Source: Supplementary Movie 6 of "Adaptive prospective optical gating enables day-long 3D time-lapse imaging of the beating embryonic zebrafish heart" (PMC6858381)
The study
The authors built a light sheet microscope system that uses brightfield images to trigger each fluorescence exposure at the same phase of the heartbeat, so beating motion is removed without stopping the heart. They apply it to heart development, immune cells after injury, and cell division.

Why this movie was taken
To film immune cells around an injured, beating heart. A laser was fired at the apex of the ventricle in a 72 hpf (hours post-fertilisation) zebrafish; imaging began about one hour later. Green: cardiomyocytes (myl7:GFP; the laser bleaches GFP at the injury site). Magenta: macrophages (mpeg1:mCherry). Single panel; each frame is a maximum intensity projection of a z-stack, so depth is flattened and overlapping colours do not prove contact. One stack every 180 s for about 23 h; the clock shows time post-injury. Scale bar 30 µm. The injury affects heart rhythm, which posed a challenge during imaging. The wound is not marked in the frames shown.

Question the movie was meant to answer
Where are macrophages relative to the injured ventricle over the day after injury, and how do their position and shape behave over time?

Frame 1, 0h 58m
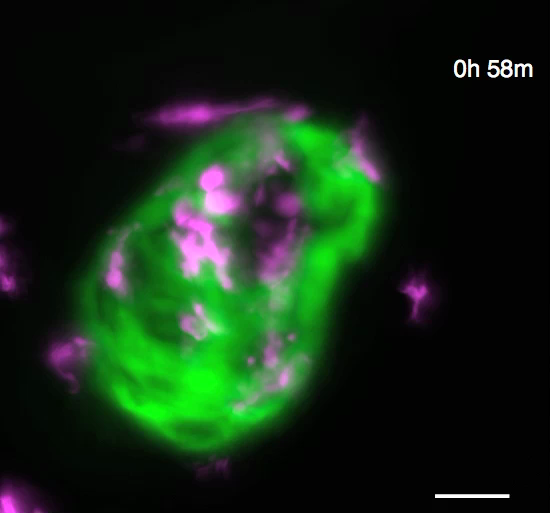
The embryonic ventricle is a pump with a thin wall of cardiomyocytes, marked here by myl7:GFP, around an endocardium-lined lumen; its contraction drives blood to the outflow tract. Macrophages, marked by mpeg1:mCherry, patrol the surrounding tissue. In other zebrafish injuries, damaged cells release cues such as ATP, hydrogen peroxide and chemokines that draw in neutrophils and macrophages, and the macrophages engulf debris and help shape repair. The experiment asks whether macrophages gather at a laser wound at the ventricular apex, stay or leave, and change shape as they do.

About an hour after injury, the myocardium still forms a largely continuous chamber, with macrophage signal already overlying it in several places. The brightest group combines rounded bodies with a branched mass, probably several cells packed together. Other macrophages lie stretched along the heart's outer edge, and branched ones sit apart from it, probably in or near the pericardial lining. This mix suggests that some cells are probing or crawling while others are compact, perhaps after engulfing material. One GFP-poor patch contains mCherry signal, but it could be bleached wound, thin wall or lumen. Without a pre-injury frame, recruited macrophages cannot be told from residents, and the projection cannot place them on or inside the wall.

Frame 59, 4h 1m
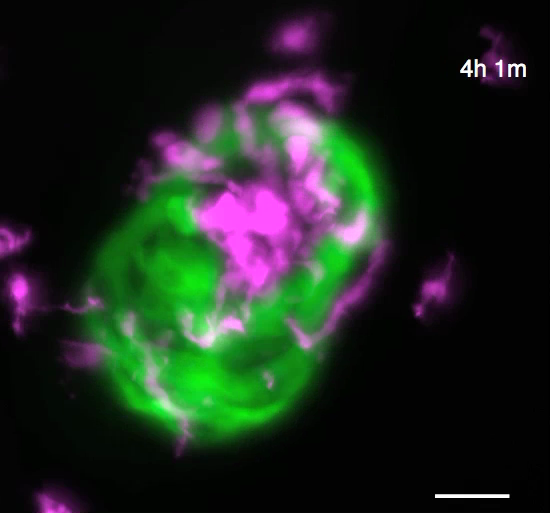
Macrophages are gathering at one part of the heart, as expected if damaged tissue there is releasing attractants. At first they mostly bordered the GFP-poor patch; within the first hour of this interval bright cells occupied it. The group then loosened and rearranged before forming the dense mass now seen, while more macrophages collected along the adjacent outer edge. Macrophage signal over the ventricle nearly doubles, from about 2,600 to 4,600 µm². In this injury model most early arrivals come from the pericardium (PMC7604347), so local crawling is likely here, though circulation could deliver some and engulfment is not resolved.

The muscle itself changes early: the GFP-poor patch roughly doubles, from about 1,000 to 2,000 µm² by 2h 34m, then holds, while the ventricle's outline stays steady. Macrophage overlay does not explain this, because the gap is dark in GFP alone. Loss of dying cardiomyocytes is a good candidate: in this model necrotic cells leave or break up within about two hours, without needing macrophages (PMC9616726). Local relaxation of a wound that first swelled could also widen it. A gap that grows and draws macrophages is more likely wound than ordinary lumen.

Elsewhere over the ventricle, stretched or branched macrophages appear and vanish between frames, suggesting transient patrol. One macrophage beside the heart stays nearby while remodelling its processes, so not every cell is recruited.

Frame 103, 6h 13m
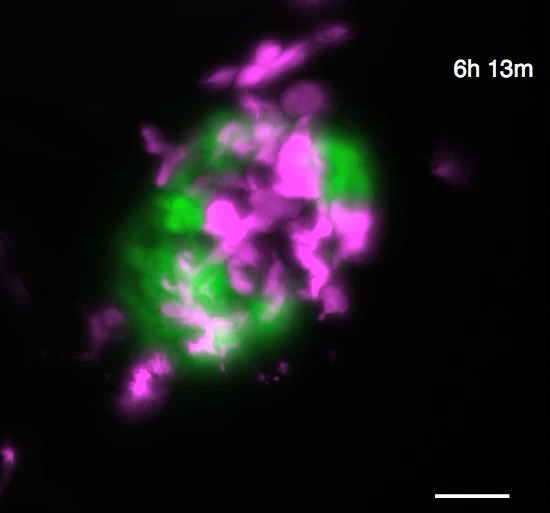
The macrophages stay at the probable wound but keep reorganising. Their dense mass opens into a ring, then separates into two compact groups that persist after 5 h, perhaps as cells redistribute around debris or engulf it. Recruitment probably continues: a long, thin macrophage outside the heart points toward the nearby wall at 4h 46m, and about 20 minutes later a branched cell, plausibly the same one, touches that edge. Another branched macrophage holds its place beside the cluster while remodelling its arms, whereas others over the chamber come and go.

The GFP-poor patch stops growing, staying near 2,000 to 2,100 µm², and the outer wall stays continuous until 6h 10m, so muscle loss does not appear to be spreading any further. Within one three-minute step, by 6h 13m, the ventricle's outline is abruptly smaller and blurred. A different contraction phase or unstable rhythm is likelier than tissue death this fast. Small mCherry specks stay put as the wall withdraws, so they probably lie outside the muscle. Macrophage shifts in this last step may therefore partly reflect heart movement.

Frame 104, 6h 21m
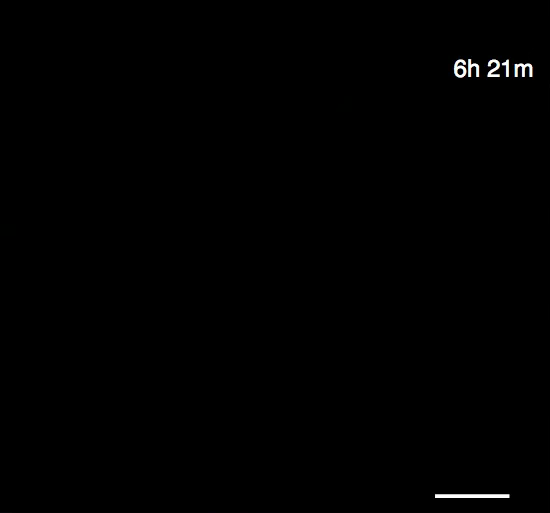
The state of the heart and its macrophages cannot be read at 6h 21m, because myl7:GFP and mpeg1:mCherry signal vanish together, even after brightening. No cell process plausibly explains this: cardiomyocytes and macrophages are separate lineages with independent reporters, both proteins are stable for hours, and macrophages well away from the ventricle disappear within the same eight minutes. The blank therefore does not show cell death, dispersal from the wound or bleaching.

Fluorescence exposures here wait for a recognised heartbeat phase, so the injured heart may have beaten too irregularly, or paused, for the trigger to fire. The sudden change in ventricular outline at 6h 13m fits synchronisation already failing, which modestly supports the earlier reading of a phase or rhythm problem over tissue loss. An interruption or reset of the microscope is equally possible, so the blank alone does not prove arrhythmia or arrest. The macrophages probably remain near the wound, but only returning signal can test that.

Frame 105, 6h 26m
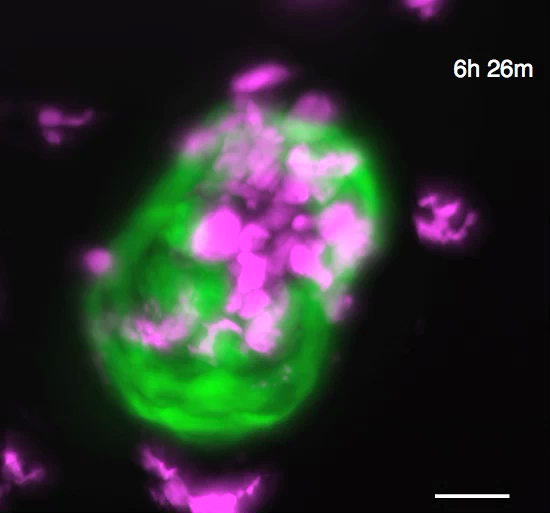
The heart and its macrophages survived the gap: within five minutes of the blank, myl7:GFP and mpeg1:mCherry are bright again in both the ventricle and the surrounding cells. Cells could not lose and remake that much of both proteins so quickly, so the blank was an acquisition failure. A lost heartbeat trigger remains plausible, but the recovery cannot distinguish it from a microscope reset.

The myocardium again has a broad, nearly continuous outer wall, so the small outline at 6h 13m was probably a different contraction phase or unstable rhythm, not tissue loss. Macrophages still crowd the GFP-poor patch, as predicted, now as many rounded, packed bodies, with others over the neighbouring wall. Rounding would fit cells holding engulfed debris, but cargo is not resolved. Macrophages away from the heart remain branched or elongated. The cluster's new layout may reflect the restored heart position as much as crawling, so this interval alone does not show new recruitment.

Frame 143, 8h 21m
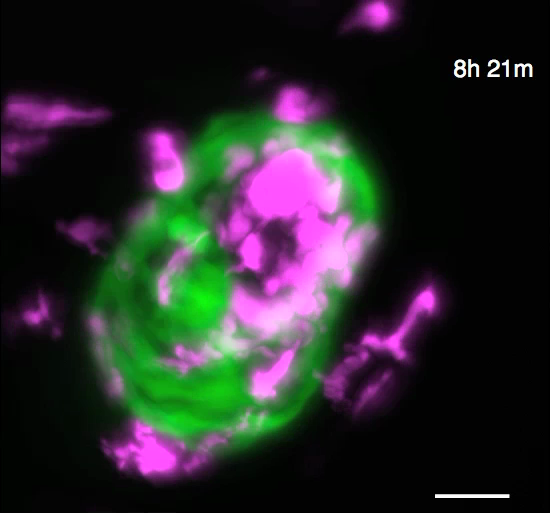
Macrophages are consolidating at the probable wound. The rounded bodies packed across the patch until about 7h 5m give way by 7h 23m to one large bright mass, which persists at 8h 21m while neighbours form a loose ring around a dim centre. At nearly 30 µm across, the mass is probably several overlapping macrophages; fusion or swelling with debris cannot be excluded. Because the ventricle's outline stays steady, this is mostly real cell rearrangement. It looks like redistribution within the site, and a net gain in cell number cannot be read from the projection.

Some macrophages are rounded around an mCherry-poor interior, such as one beside the wall at 7h 41m. This could be a phagocytic vacuole, which modestly supports engulfment, though the cargo is unlabelled.

Traffic outside is not all aimed at the wound: one macrophage, probably the same cell throughout, rounds up against the opposite wall by 7h 41m, then spreads ragged processes there. Others along the flank switch between rod-like and branched forms, probably still patrolling.

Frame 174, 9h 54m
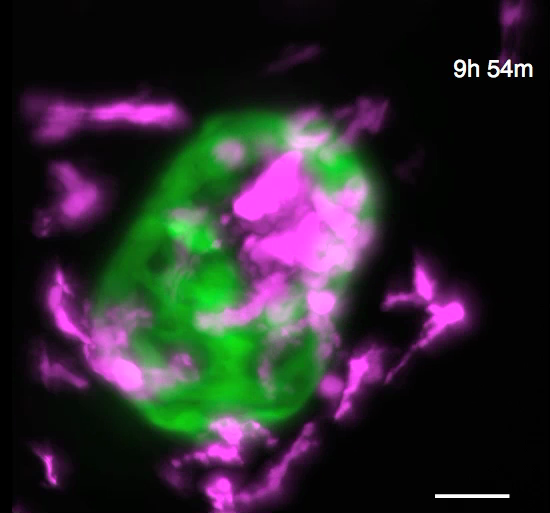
Macrophages at the probable wound first pack together, then partly separate. The ring's dim centre fills by 8h 51m, and the cells form one broad, notched mass by 9h 39m. Fifteen minutes later a gap divides it into two elongated, angular groups. This favours overlapping, motile cells over a single fused or swollen macrophage, though lobes of one large body cannot be excluded. The site stays crowded, with no sign yet of mass departure.

Exchange with surrounding tissue probably continues. A macrophage stretches along the flank at 8h 36m; at 8h 51m a branched cell, perhaps the same one, reaches the wall beside the cluster, and macrophage signal lingers there through 9h 24m. Others nearby remain outside, still remodelling their arms at 9h 54m, so nearness to the wound does not commit every cell to entering.

The GFP-poor patch begins to shrink beneath the cells, from about 2,000 to 1,730 µm². The whole ventricular outline narrows too, but by only about 4%, so the surrounding myocardium is probably drawing in around the gap. A slow change in orientation or contraction phase could contribute, and the projection cannot show how the muscle closes in.

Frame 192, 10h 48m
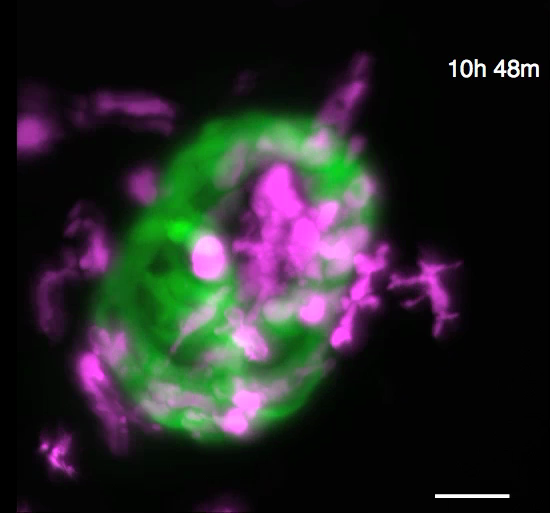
Macrophages at the edge of the probable wound are exchanging places with cells over the neighbouring myocardium. An elongated macrophage lies on the far side of the GFP-poor gap at 9h 57m, before any bridge to the cluster. By 10h 3m a lobed strand links that side to the crowd. By 10h 12m the link has thinned and a bright body with a long tail lies on the far side, and it shortens into a compact, rounded cell there by 10h 48m. One macrophage may have crawled out of the cluster along the strand, but the cell already waiting there could instead have reached in and withdrawn, so the direction is unresolved. The remaining cluster breaks into smaller, rounded bodies, which further weakens the idea of a single fused giant cell.

A branched macrophage reaches the wall beside the cluster by 10h 12m, and mCherry signal below the ventricle gives way to cells overlying its lower wall. Those cells could instead have left the imaged depth. Macrophages still cover most of the patch, so this looks like turnover rather than resolution. The GFP-poor patch keeps narrowing, to about 1,580 µm², as expected if myocardium is closing in around it.

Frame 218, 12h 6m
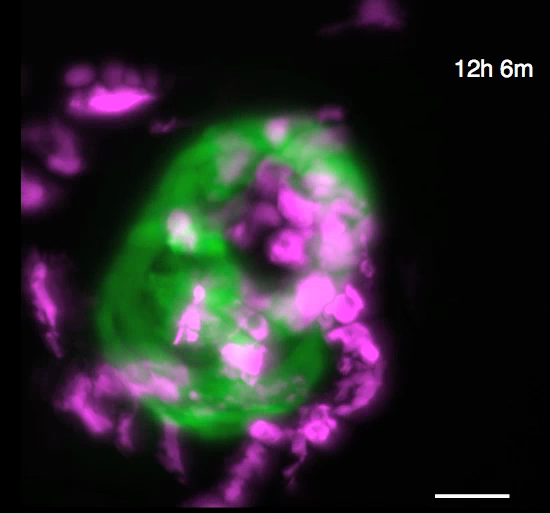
Macrophages are shifting from the centre of the probable wound toward the ventricle's edge. The cells in the GFP-poor patch form a ring at 11h 39m, then shrink into a looser group against one side, leaving its lower margin empty by 12h 6m. Meanwhile, ragged macrophages appear along the neighbouring outer wall from 11h 39m and build an arc, and macrophage signal just outside the heart roughly doubles from its level at 11h 0m. Cells leaving the patch, newcomers from surrounding tissue, or both could supply this arc. Some of its members surround mCherry-poor interiors, possibly phagocytic vacuoles.

Traffic runs both ways. A branched macrophage throws a long, thin arm toward the wall at 11h 15m; it is gone from outside by 11h 27m as bright bodies occupy that margin, so it probably attached. Another stretches from the opposite edge, loses contact by 11h 54m, and probably moves tens of micrometres away. The branched cell counted earlier as arriving appears off the wall at 11h 0m, so contact was not commitment.

The patch shrinks to about 1,300 µm² while the ventricle's outline narrows only slightly. Myocardium closing over or around the wound would explain this and might squeeze cells outward, though the order of cause and effect is a guess.

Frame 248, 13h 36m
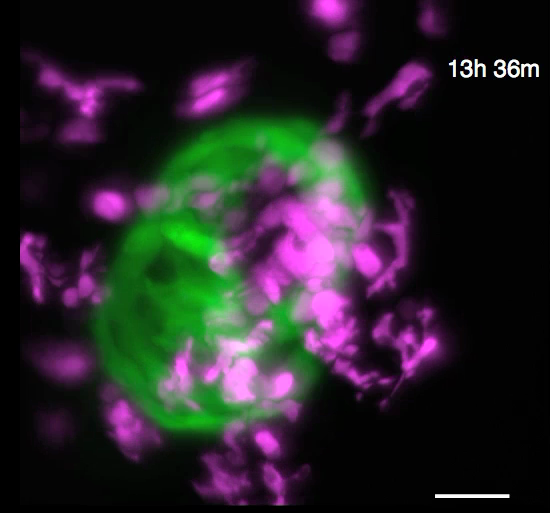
The arc of macrophages along the outer wall was temporary, while the probable wound stays crowded as the arc breaks up. The arc's cells first draw together into bright, compact bodies beside the wall by 12h 36m, leaving part of the lower margin bare by 12h 51m. Within the next 15 minutes ragged, branched arms replace much of this group, and by 13h 36m branched macrophages lie up to about 30 µm off the wall. Compact cells may be respreading and crawling away, but slender macrophages had lined up just outside since 12h 21m, so some of the branched cells are probably newcomers. Macrophage signal beside the heart, about 3,400 µm² near 12h 40m, is the highest so far.

Inside the GFP-poor patch, scattered cells gather into a ragged central group by 12h 36m and a broad mass by 13h 36m, which closes over the previously bare lower margin. This is rearrangement more than refilling, because macrophages cover roughly two thirds to nine tenths of the patch's centre throughout. Attractant or uncleared debris may still hold cells there. The patch pauses near 1,300 µm², and the myocardium keeps its outline, so the changes here are mainly macrophage movement.

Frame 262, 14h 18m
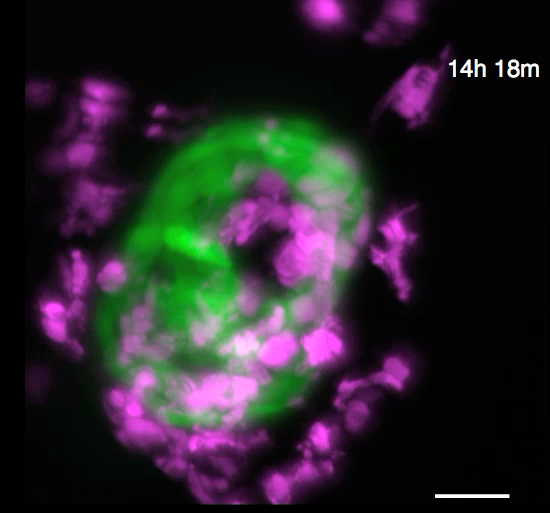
Macrophages are redistributing again, from the centre of the probable wound toward the lower ventricular wall. The mass in the GFP-poor patch opens by 13h 57m, leaving a loose ring around an empty centre at 14h 18m; this is the clearest emptying since cells packed the site. Meanwhile large, rounded macrophages crowd the lower chamber, most densely around 14h 3m, and others line the wall just outside. Cells from the patch and newcomers could both contribute; local attractant or debris may be drawing them.

The ragged group beside the wall draws in and is replaced by compact bodies at the margin by 13h 51m, suggesting that at least some of those cells re-engaged with the heart rather than crawling away, as I suggested earlier. Exit continues too: a rounded cell separates from the lower margin between 13h 57m and 14h 3m, and a branched macrophage extends from the flank at 14h 12m and stands clear six minutes later.

The patch narrows a little further, to nearly 1,200 µm², so macrophages are leaving a gap that is already much smaller than at its widest. This fits a closing wound, without showing that the cells caused it.

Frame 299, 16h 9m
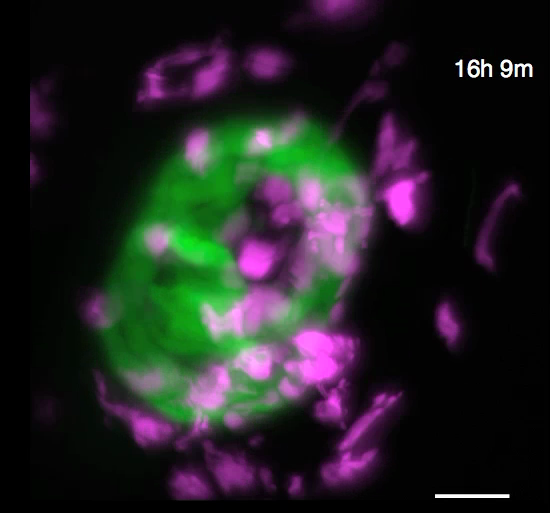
Macrophages are thinning out over much of the ventricle but regrouping at its lower wall. The GFP-poor patch is largely empty at its centre by 15h 33m, though macrophages persist along its margins. Rounded cells cross it briefly, one around 15h 36m and another from about 16h 3m to 16h 9m, so the probable wound still attracts visitors but no longer holds a crowd. Near the lower wall, macrophage bodies form a compact mass at 15h 48m, show a ring around an mCherry-poor space at 15h 51m, then pack densely again by 16h 9m. Opening and closing within minutes fits several cells shifting against each other better than the one-way collapse of a vacuole; engulfment remains unproven.

On the flank beside the wound, macrophage processes reach about 60 µm outward from 14h 54m to 15h 51m. This proves to be at least partly a chain of cells, because it breaks into separate pieces from 15h 48m; by 16h 9m a compact body beside the wall and a rod-like cell remain. Myocardium uncovered by departing macrophages looks more even, so some early GFP patchiness around the wound was probably overlay. The patch holds near 1,100 to 1,200 µm², so its shrinkage has slowed. A doubled outline at 15h 3m, gone three minutes later, is probably a missed heartbeat phase.

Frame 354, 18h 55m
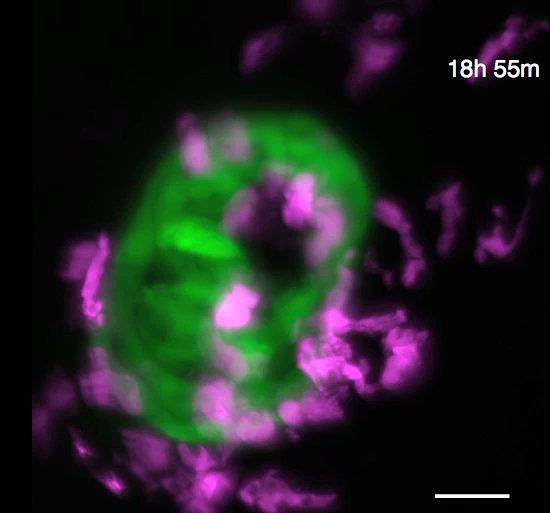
Macrophages are leaving the face of the ventricle while staying active around its edge. The centre of the GFP-poor patch empties by 16h 36m and stays largely open, with macrophages mostly along its rim, though compact bright cells visit its borders and interior from 18h 28m to 18h 37m. Branched cells cross the chamber at 17h 4m and are gone by 18h 1m, like earlier patrols. The lower wall remains crowded throughout, increasingly with rounded cells, so the thinning is regional rather than a general departure.

Beside that wall, a compact mass at 17h 4m is replaced by ragged bodies with outward arms, and by 18h 55m by a loose, looped group reaching nearly 40 µm off the heart. Compact cells may be spreading and crawling away, but newcomers could also build this group, so net departure is unproven.

The uncovered myocardium shows a smooth rim and ridges, possibly trabeculae, without evident spreading loss. The patch now measures about 1,050 µm², half its widest extent, and macrophages packed it for hours before it cleared. That history fits a wound whose margins have drawn in. In the same injury model GFP-negative lesions shrink by roughly 80% between 6 and 24 h (PMC9616726), so this one is closing incompletely, or part of the gap is normal lumen or opening.

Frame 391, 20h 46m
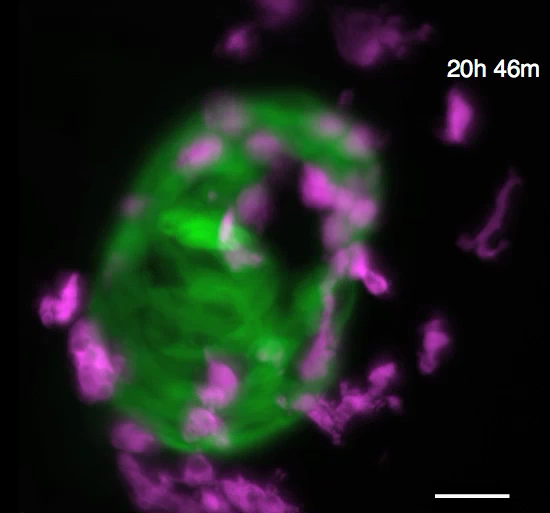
The large gathering of macrophages beside the ventricle is breaking up into separate cells, perhaps because the local attractant is fading or debris has been cleared. The looped group packs into a dense, ragged mass by 19h 13m, shows many rounded lobes by 19h 31m and splits by 19h 52m. By 20h 10m only small angular cells and a chain touching the lower wall remain. The chain persists to 20h 46m, so some contact lasts. One branched cell nears the flank at 20h 28m, and a bright body occupies that wall 18 minutes later, so probable re-entry accompanies dispersal.

The lower wall clears as well: macrophages still cover more than half of it at 19h 13m, but under a quarter by 20h 46m. The GFP-poor patch keeps rounded cells along its rim and admits others only briefly, around 19h 52m and again near 20h 31m. Its area stays near 1,100 µm².

The continuous myocardium looks slightly larger; a more relaxed heartbeat phase is likelier than rapid growth or repair.

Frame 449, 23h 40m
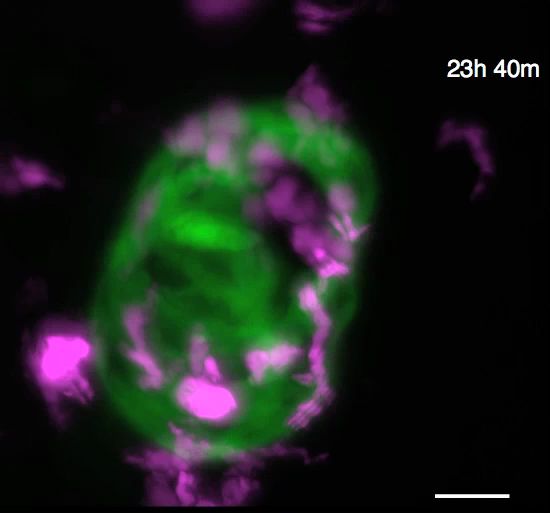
Macrophages re-engage with the ventricle, though as a smaller population than at the height of the response. Their signal over the heart rises modestly from its low at 20h 46m, to about 3,300 µm² against roughly 6,000 µm² near 9 h, while signal just outside falls by nearly half. The response has therefore waned without ending. The chain touching the lower wall gives way to ragged cells over that wall by 21h 16m and a bright mass there at 22h 13m, probably the same cells crawling onto the heart. By 23h 40m the flank is nearly clear and a stretched chain lies along the wall, suggesting retraction or attachment, though some cells may have left the imaged depth.

From 22h 43m a macrophage lodged at the flank sends branched arms outward, while slender processes, perhaps its own, reach across the GFP-poor patch. Ragged and rounded cells cover up to about half of the patch's centre between 22h 52m and 23h 40m, which is a partial and changeable visit, not the full packing of earlier hours. Very bright, compact bodies over the lower chamber and beside the opposite wall probably reflect contraction or overlap of macrophages; increased mCherry or engulfment is possible.

The patch stays near 1,100 µm². The ventricle's outline is as large as it was at 4 to 7 h, when the patch was nearly twice this size, so overall heart size does not explain the earlier shrinkage.

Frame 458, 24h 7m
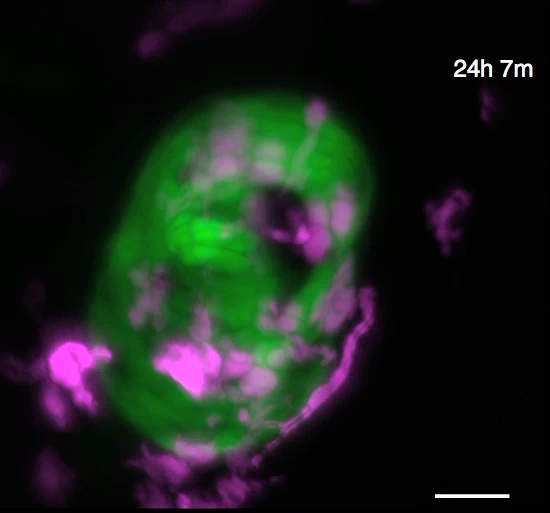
Macrophages stay active a day after injury, but the heart is no longer held cleanly at one phase, which limits what this half hour shows. From 23h 49m to 24h 4m the myocardium has doubled contours, clearest at 23h 55m, so different depths were probably captured at different points of the heartbeat. An irregular rhythm or a faulty trigger could cause this. The GFP-poor patch seems to drop from about 1,060 to 800 µm² within six minutes as this starts, too fast for repair.

The rounded bodies in the patch thin to one or two by 23h 52m, and mostly faint processes occupy it by 23h 58m. Small rounded cells meanwhile dot the surrounding wall; some may have crawled from the patch, but the shifted wall may also have displaced or revealed them. Another macrophage at the upper margin keeps a thin tail toward the patch.

The flank chain lengthens into a thin strand of roughly 60 µm hugging the outer wall from 23h 58m. It follows the wall despite the changing contours, which favours surface attachment or crawling over retraction. The very bright lower macrophage rounds up, showing mCherry-poor holes at 23h 58m and 24h 4m, then turns angular by 24h 7m. Phagocytic vacuoles are plausible, but their cargo is unlabelled.

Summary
The ventricle is a beating chamber of cardiomyocytes, and macrophages patrol its surface and surroundings. In the same larval injury model, macrophages reach the injured apex within 2 h and help remove debris (PMC9616726). Here the GFP-poor patch, the probable wound, doubles from about 1,000 to 2,000 µm² by 2h 34m while macrophages move in, and they keep it packed until about 10 h. Macrophage signal over the heart more than doubles, reaching about 6,000 µm² near 9 to 11 h. The patch then shrinks from about 8 h, to 1,200 µm² by 14h 18m and 1,050 µm² by 18h 55m. Macrophages line the outer wall near 12h 40m, leave the patch's centre after about 14 h, crowd the lower wall until about 19h 30m, then thin there. Signal over the heart falls to about half its peak by 20 h, followed by a modest return. Loss of both markers at 6h 21m was an acquisition failure, and doubled heart contours from 23h 49m show phase-locking failing, so late positions are less certain.

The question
The movie answers this largely. Macrophages concentrate on the patch for the first ten hours, spread to its rim, the outer wall and the lower wall, and are fewer over the heart a day later, though still active. Their shapes range from rounded and packed to branched, rod-like or stretched, and change within minutes to tens of minutes. A gap that grows, fills with macrophages and then shrinks is probably the wound, but the wound is unmarked, there is no pre-injury or uninjured comparison, and projection hides depth. Cell origin, number and engulfment cannot be determined.

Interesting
1. The patch doubles, then loses about half its area while macrophages come and go. Early loss of dying cardiomyocytes followed by closure would explain this; slow rotation of the heart or a residual natural opening could contribute. The size change is fairly certain, the cause is not. In this model closure does not require macrophages (PMC9616726). Cardiomyocyte nuclear and membrane labels, with macrophage-depleted and sham-treated fish measured in 3D at one phase, would test this.

2. Macrophages surround mCherry-poor interiors (12h 6m; 23h 58m to 24h 4m), possibly phagosomes. Confidence is moderate, since folded or neighbouring cells could look hollow. Lysosomal dye with a pH-resistant cardiomyocyte label, viewed in single z-planes, could reveal cargo.

3. After about 14 h the patch is mostly open, yet single macrophages cross it within minutes (16h 3m to 16h 9m) and partly cover it near 23h 40m. Remaining attractant may draw them, or they may be routine patrols of the heart. The visits are clear, the reason is a guess. Photoconverting macrophages and comparing visits with intact wall and with uninjured hearts would separate these.

